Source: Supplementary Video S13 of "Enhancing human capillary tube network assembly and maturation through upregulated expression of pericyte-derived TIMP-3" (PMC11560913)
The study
The authors culture human umbilical vein endothelial cells, alone or with human brain vascular pericytes, in 3D collagen type I gels in serum-free medium with defined growth factors. The pericytes carry a TIMP-3 (metalloproteinase inhibitor) transgene that doxycycline can switch on. The authors test what inducing it does to the cultures.

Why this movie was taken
It is the co-culture control without doxycycline, over the early period; a companion movie has doxycycline added. Brightfield images are overlaid with GFP fluorescence. Green marks the pericytes; the endothelial cells are unlabelled and seen only in brightfield. Single panel, 10x objective, an image every 15 min from 0 to 56 h. Scale bar 100 µm. No clock is printed (the label reads "No timestamp data"). The movie number, and so the no-doxycycline condition, is taken from the file name; the frames carry no treatment label.

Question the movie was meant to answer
How do the endothelial cells and GFP pericytes behave over the first 56 h of co-culture without doxycycline?

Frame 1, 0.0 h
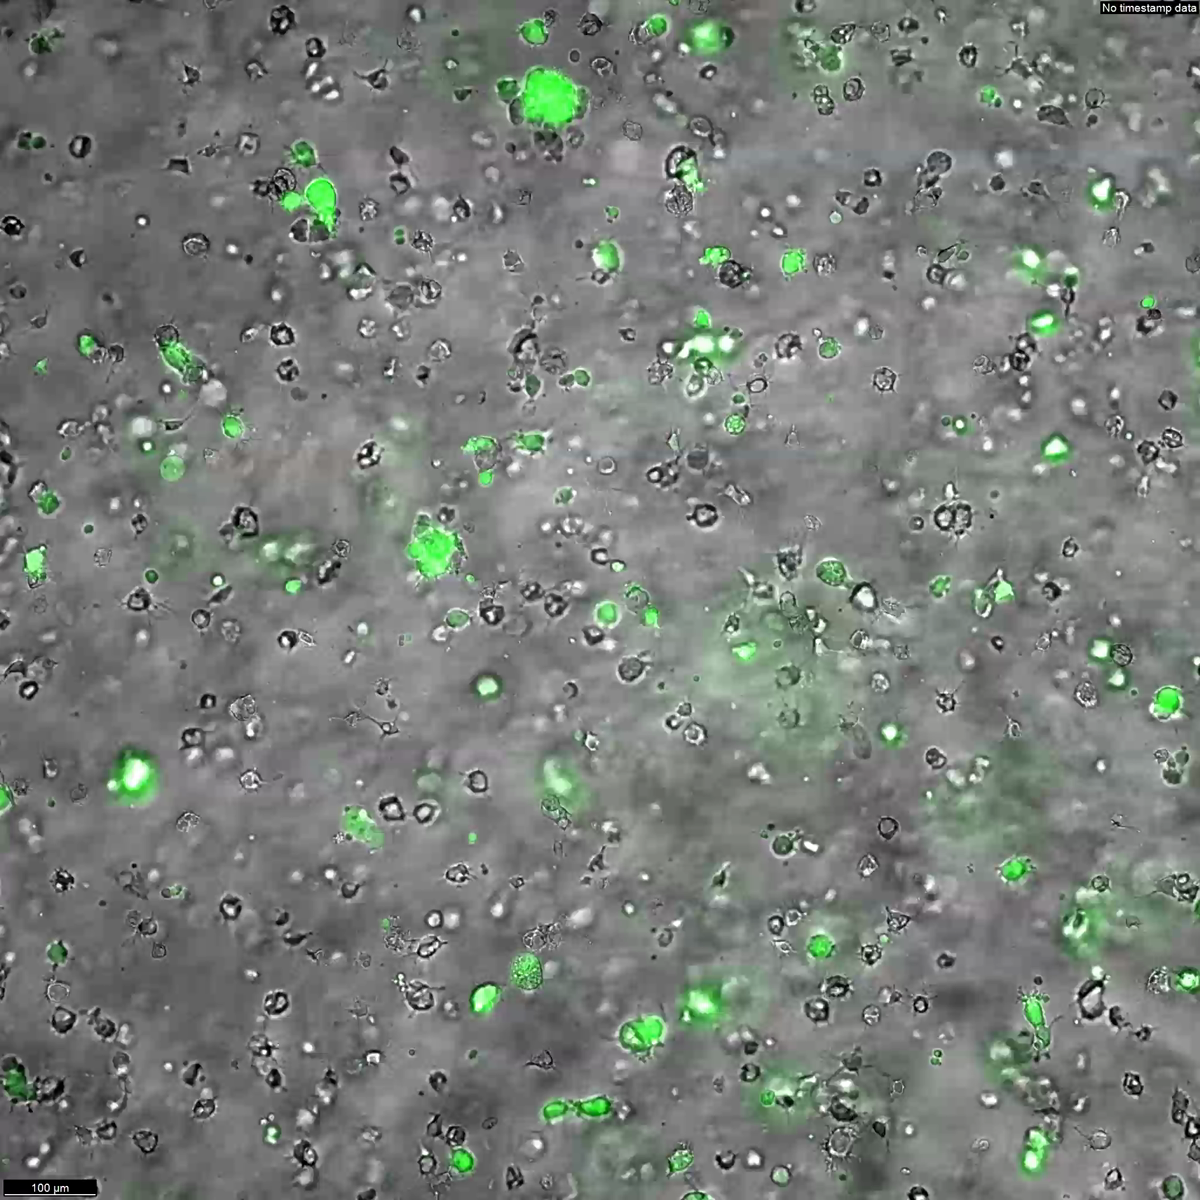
Two human cell types have been suspended in collagen I and must assemble a vessel-like network from scattered cells. In related 3D cultures, endothelial cells grip collagen through α2β1 integrin, form vacuoles under Cdc42 and Rac control, and use the membrane protease MT1-MMP to clear matrix, opening lumens and leaving tunnels. Pericytes, recruited by endothelial PDGF-BB and HB-EGF, migrate through those tunnels, settle on the tubes and promote basement membrane deposition. TIMP-3 inhibits MT1-MMP, so inducing it in pericytes would test how far both cell types depend on proteolysis. Without doxycycline, this culture should show assembly with the transgene off, giving the baseline.

The culture is still at the dispersed stage, with no tubes or connected cords. Most endothelial cells, unlabelled and more numerous, are single and rounded, though many already bear short spiky protrusions and a few are stretched, so they have begun to engage the collagen. Pale centres in some could be early vacuoles, but refraction through round cells gives the same look. The GFP-positive pericytes are also mainly rounded; several sit in compact clumps with unlabelled cells at their edges, probably aggregates carried over from seeding rather than recruitment. The hazy GFP comes from pericytes at other depths.

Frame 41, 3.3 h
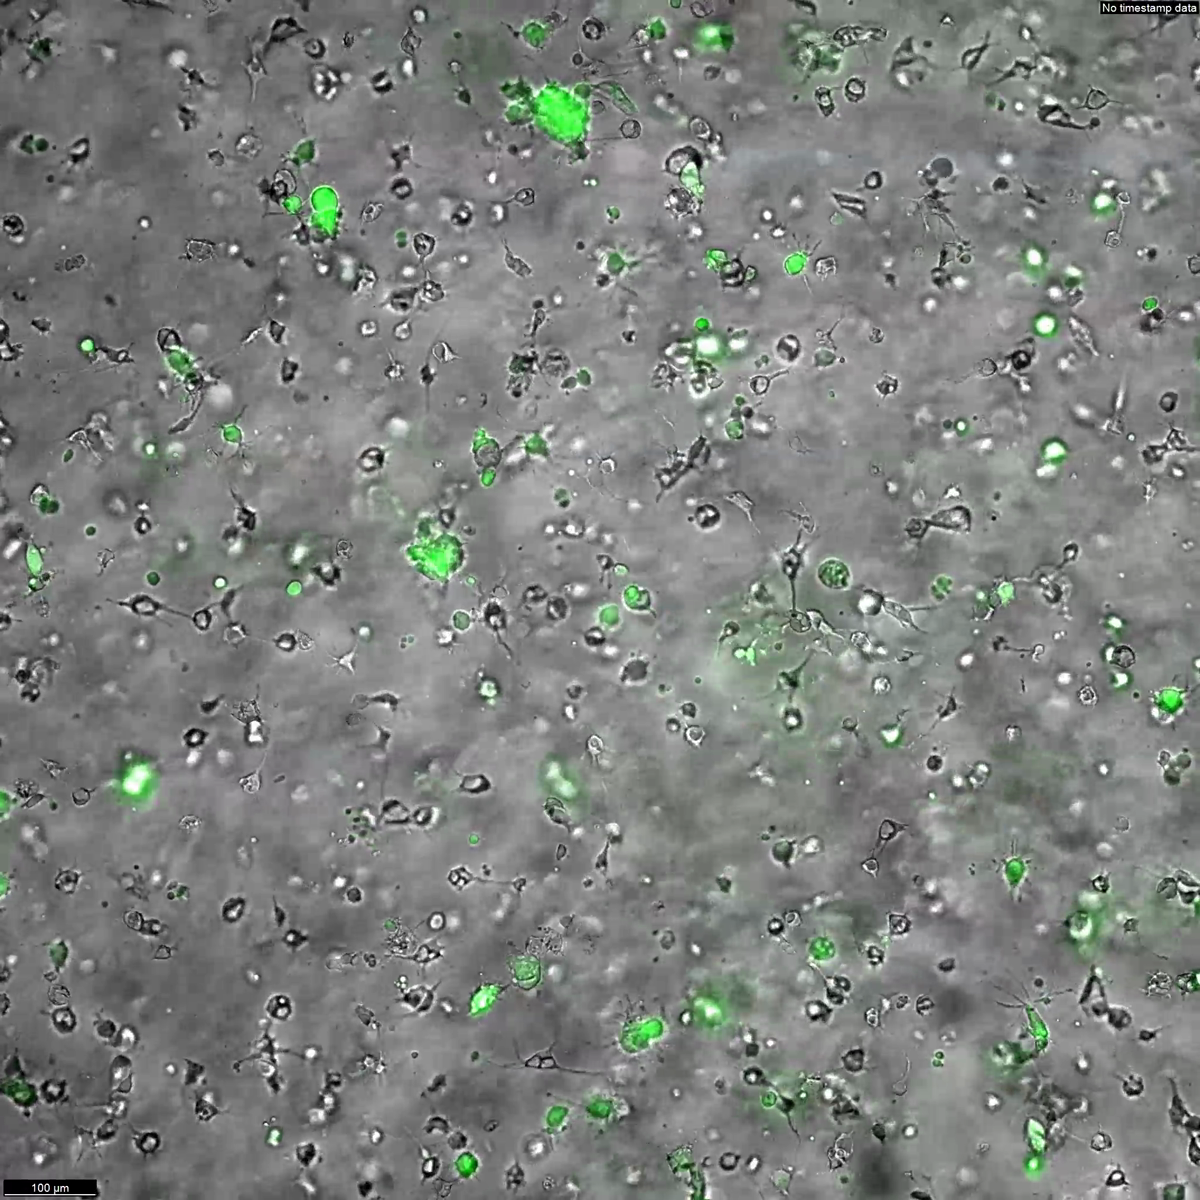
The endothelial cells are moving from attachment to active exploration of the collagen. Many have changed from rounded to teardrop, spindle or branched shapes, with thin processes often longer than the cell body. The change is gradual, and long processes are clear from about 1.7 h. Probably Rac- and Cdc42-driven actin pushes these processes out while α2β1 integrin anchors them to fibrils. Cell bodies mostly move little, so reaching outward precedes much migration. Some processes now touch or closely approach neighbours, giving short chains, though overlap at different depths could mimic contact. These may be the first links of cords; no continuous tube is visible, and pale cell interiors still cannot be called vacuoles with confidence.

The GFP-positive pericytes lag. Many remain round, but several single ones now bear radiating spikes, and a few are stretching. Their large clumps persist with rougher, shifting edges; the uppermost one bulges on one side from about 1.1 h, then changes outline again, so its cells are motile without dispersing. Pericytes show no clear recruitment to endothelial chains yet.

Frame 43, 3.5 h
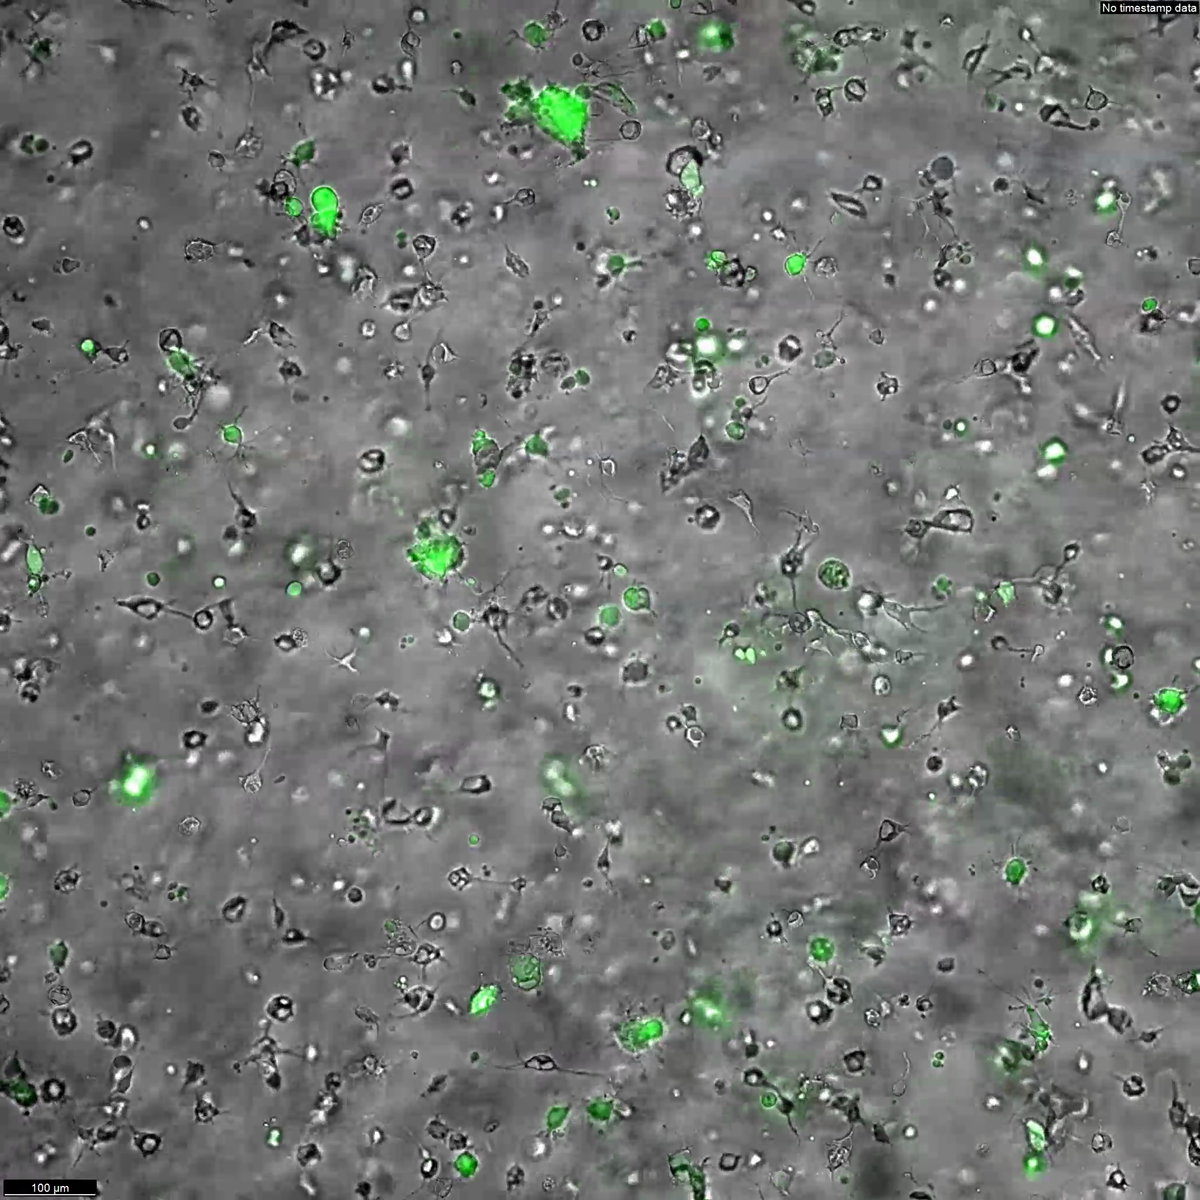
Over this single 15 min step the culture stays in the exploratory phase, and the cells mainly remodel their protrusions rather than move. Right of centre, several endothelial cells that were separate, branched shapes now line up as a more continuous wavy strand, with bodies and processes meeting end to end. This strengthens the idea that process contact starts the cords, probably stabilised by VE-cadherin junctions, although one frame cannot show that the link will last, and there is no sign of a lumen. Elsewhere, individual endothelial cells change outline while staying in place, so extension and retraction are both under way.

Single pericytes are similarly restless. A spindle-shaped one at the lower right, with a fan of fine processes, now has a more ragged, less elongated body and a rearranged fan, and a spiky one above it has rounded slightly. They are probably testing the collagen without committing to a direction. The large GFP-positive clumps hold together, and pericytes still show no clear recruitment to endothelial cells.

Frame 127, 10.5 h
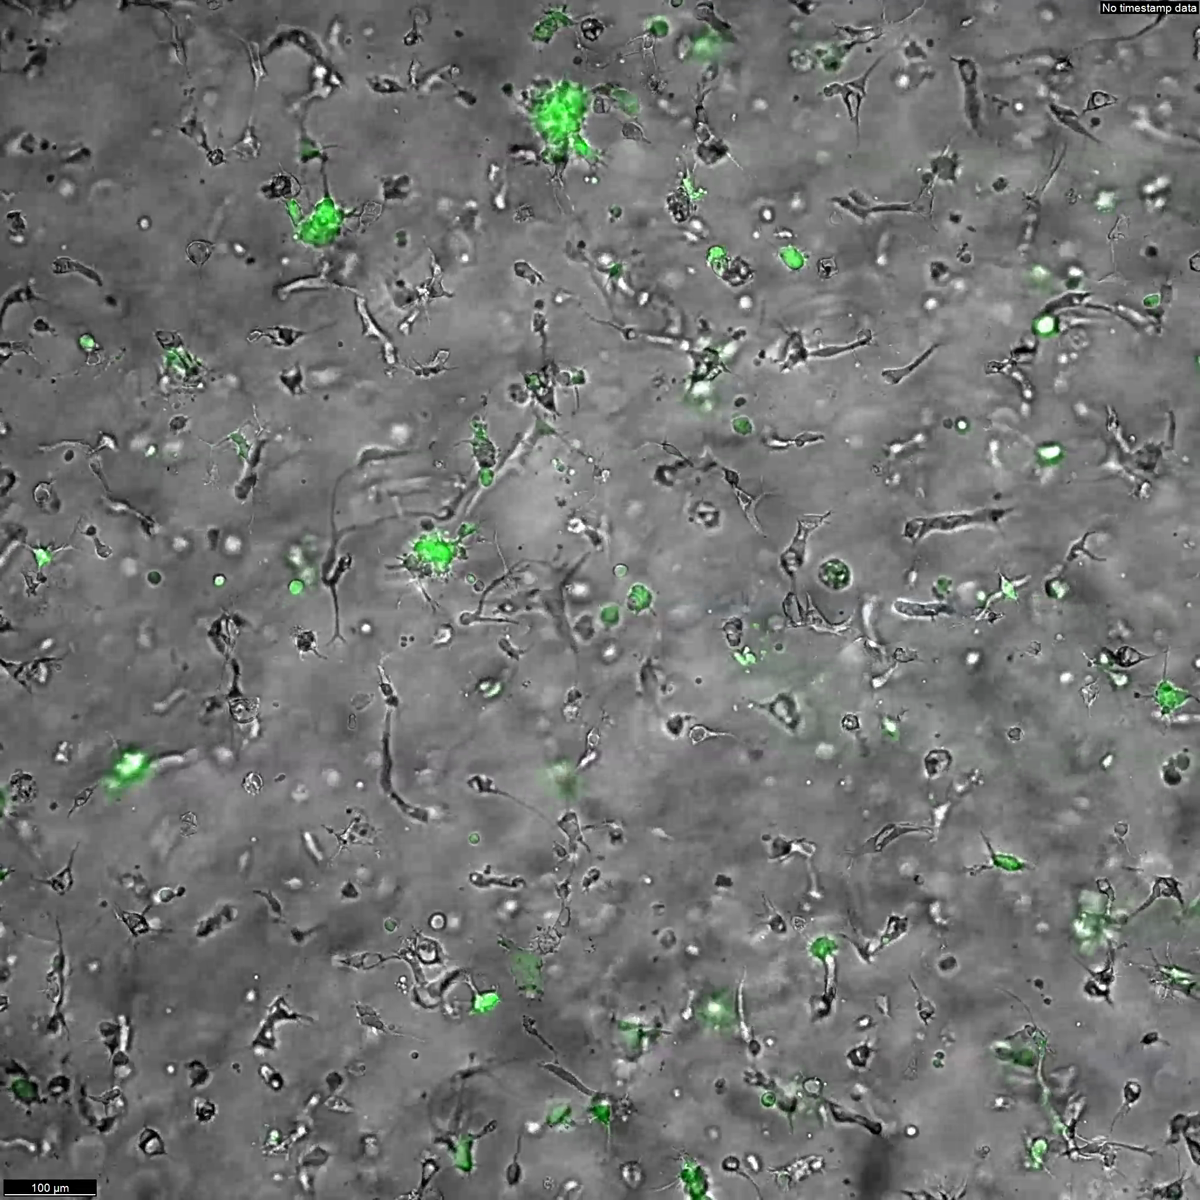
The endothelial cells have passed from probing the collagen to building multicellular cords. Rounded singles are fewer, and many cells are now long, smooth-sided segments, some joined end to end or branched. The shift is gradual, with thick segments becoming common around 8 to 9 h. Several, such as those right of centre, have a pale core between parallel edges. These could be early lumens or matrix tunnels, probably made by vacuole fusion and MT1-MMP proteolysis, but brightfield cannot separate them from refraction through a solid cord. The wavy strand noted at 3.5 h kept its links for about 6 h but has since rearranged, so early contacts last yet remain changeable.

Most pericytes still lag, but one is starting to enter a cord. At the lower right, the spindle with the fan of processes sits on a straight pale strand; GFP appears along this strand from about 9 h and by 10.5 h reaches the endothelial branch point at its far end. The pericyte is probably extending along an endothelial segment or tunnel, though the strand could be its own process. Nearby, a rounded pericyte stretches into a spindle between about 9 and 9.5 h, and another keeps its round body against a newly formed endothelial segment, which fits early recruitment or chance. The clumps have become spiky. GFP-positive area is about a third of that at 0 h and several cells dim without moving, so a missing signal does not prove a missing pericyte.

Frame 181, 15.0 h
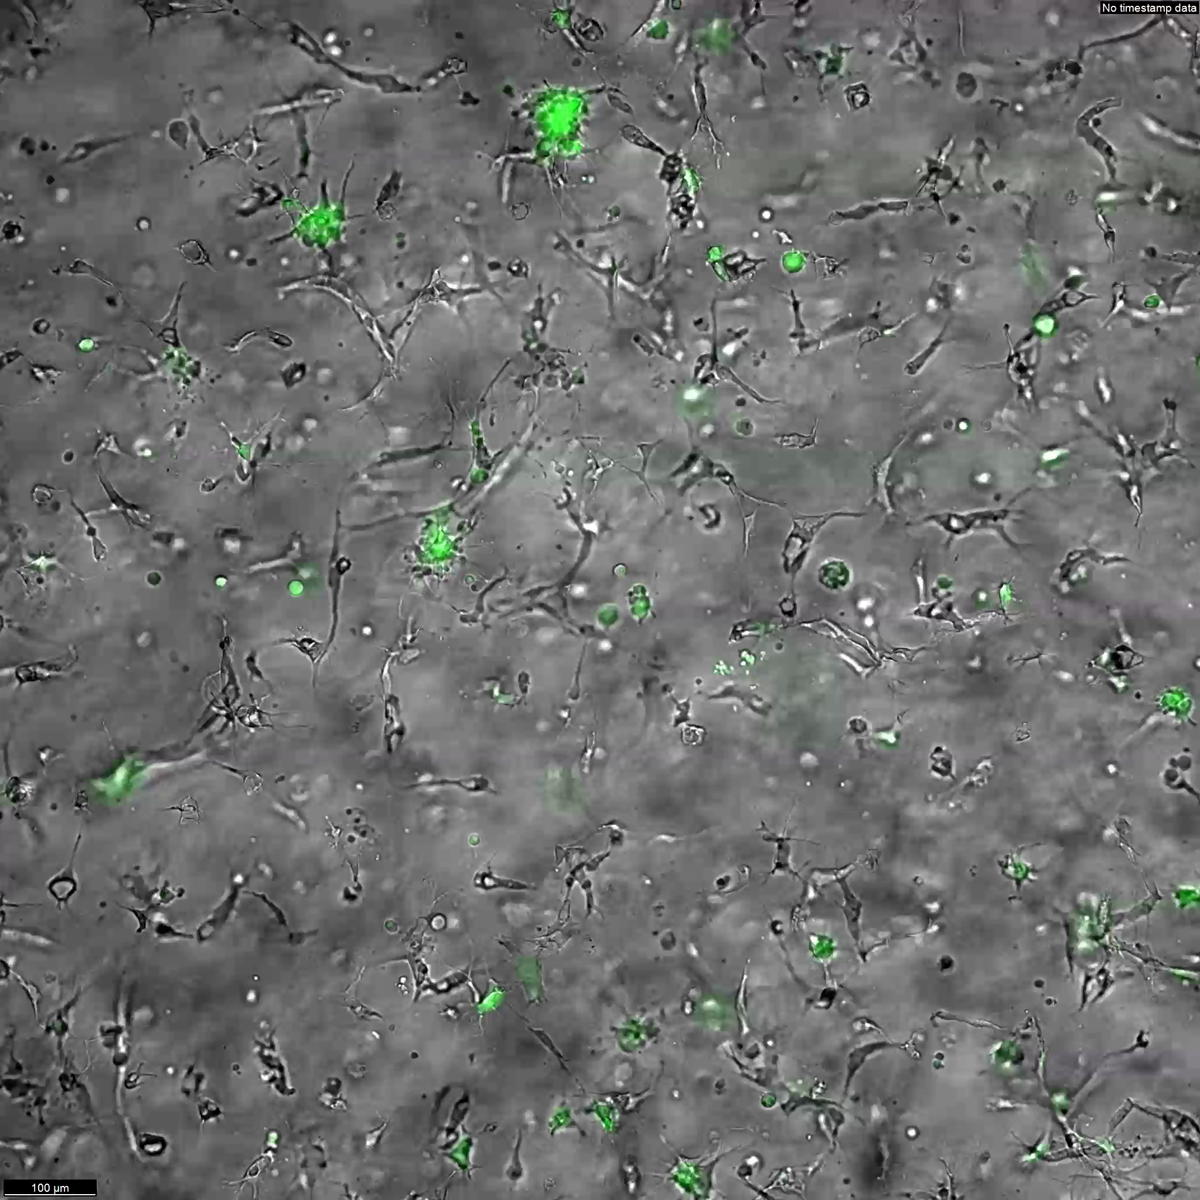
The endothelial cells are now linking short segments into longer, branched cords, by repeated extension, contact and pruning. At the upper left, separate pieces have joined into one long strand, and below it neighbouring segments meet in a forked cord. At the lower right, cells reach toward each other from about 12.8 h and form an angular, branched group by 14.2 h. Junctional adhesion and actomyosin tension probably decide which contacts survive.

Remodelling also removes structure. One of the pale-cored segments right of centre shortens by about 12 h and becomes a compact, branched cell, so its core was probably not a stable lumen; others keep their shape, and lumens remain unproven.

Most pericytes extend spikes in place, but the one on the pale strand travels. Its body shifts about 55 µm along the strand, mostly between 10.5 and 12 h, and settles near the endothelial branch point, the first clear case of a pericyte moving along a cord or its tunnel; a second cell coming into focus is less likely, because GFP is continuous along the strand. In related cultures, tunnels made by endothelial cells are where the two cell types meet (PMC9441561). Elsewhere, the lower-right spindle retracts into a star shape almost in place. Nearby, a round pericyte turns spiky while the endothelial segment beside it shrinks to a small body on a thin stalk; the stalk stays attached, so this contact is lasting. The large clumps stay intact.

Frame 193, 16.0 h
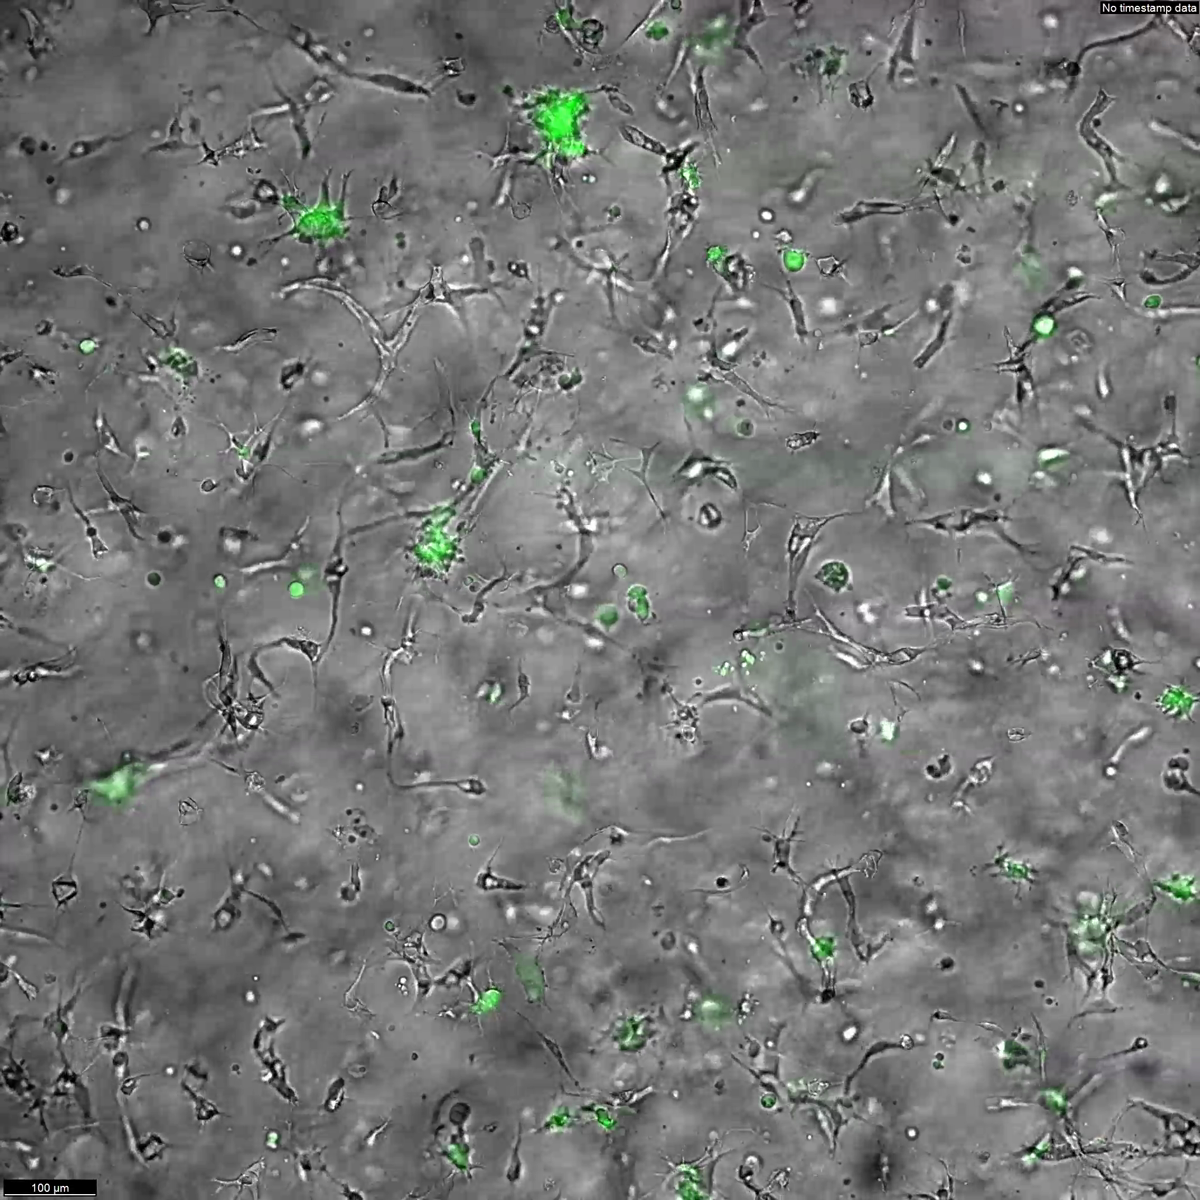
The endothelial cells continue joining cords end to end, and some links form within an hour. Left of centre, a vertical strand and a separate horizontal cell now form one L-shaped cord, while the forked cord at the upper left keeps its smooth outline, suggesting some connections are being stabilised, probably by junctions and matrix anchorage. Pruning continues: the long strand near the top left no longer appears joined to the small cell at its tip.

In the angular group at the lower right, an endothelial segment becomes a smooth, pale-cored arc from about 15.5 h, and by 16.0 h its end reaches the round pericyte that already sits on an endothelial stalk. The pericyte barely moves, so here the endothelial cells make both approaches; contact at one focal plane still needs confirming. The pale core could be an early lumen or refraction.

Farther right, a star-shaped pericyte stretches into a spiky spindle, perhaps polarising before migration, but the large clumps stay intact.

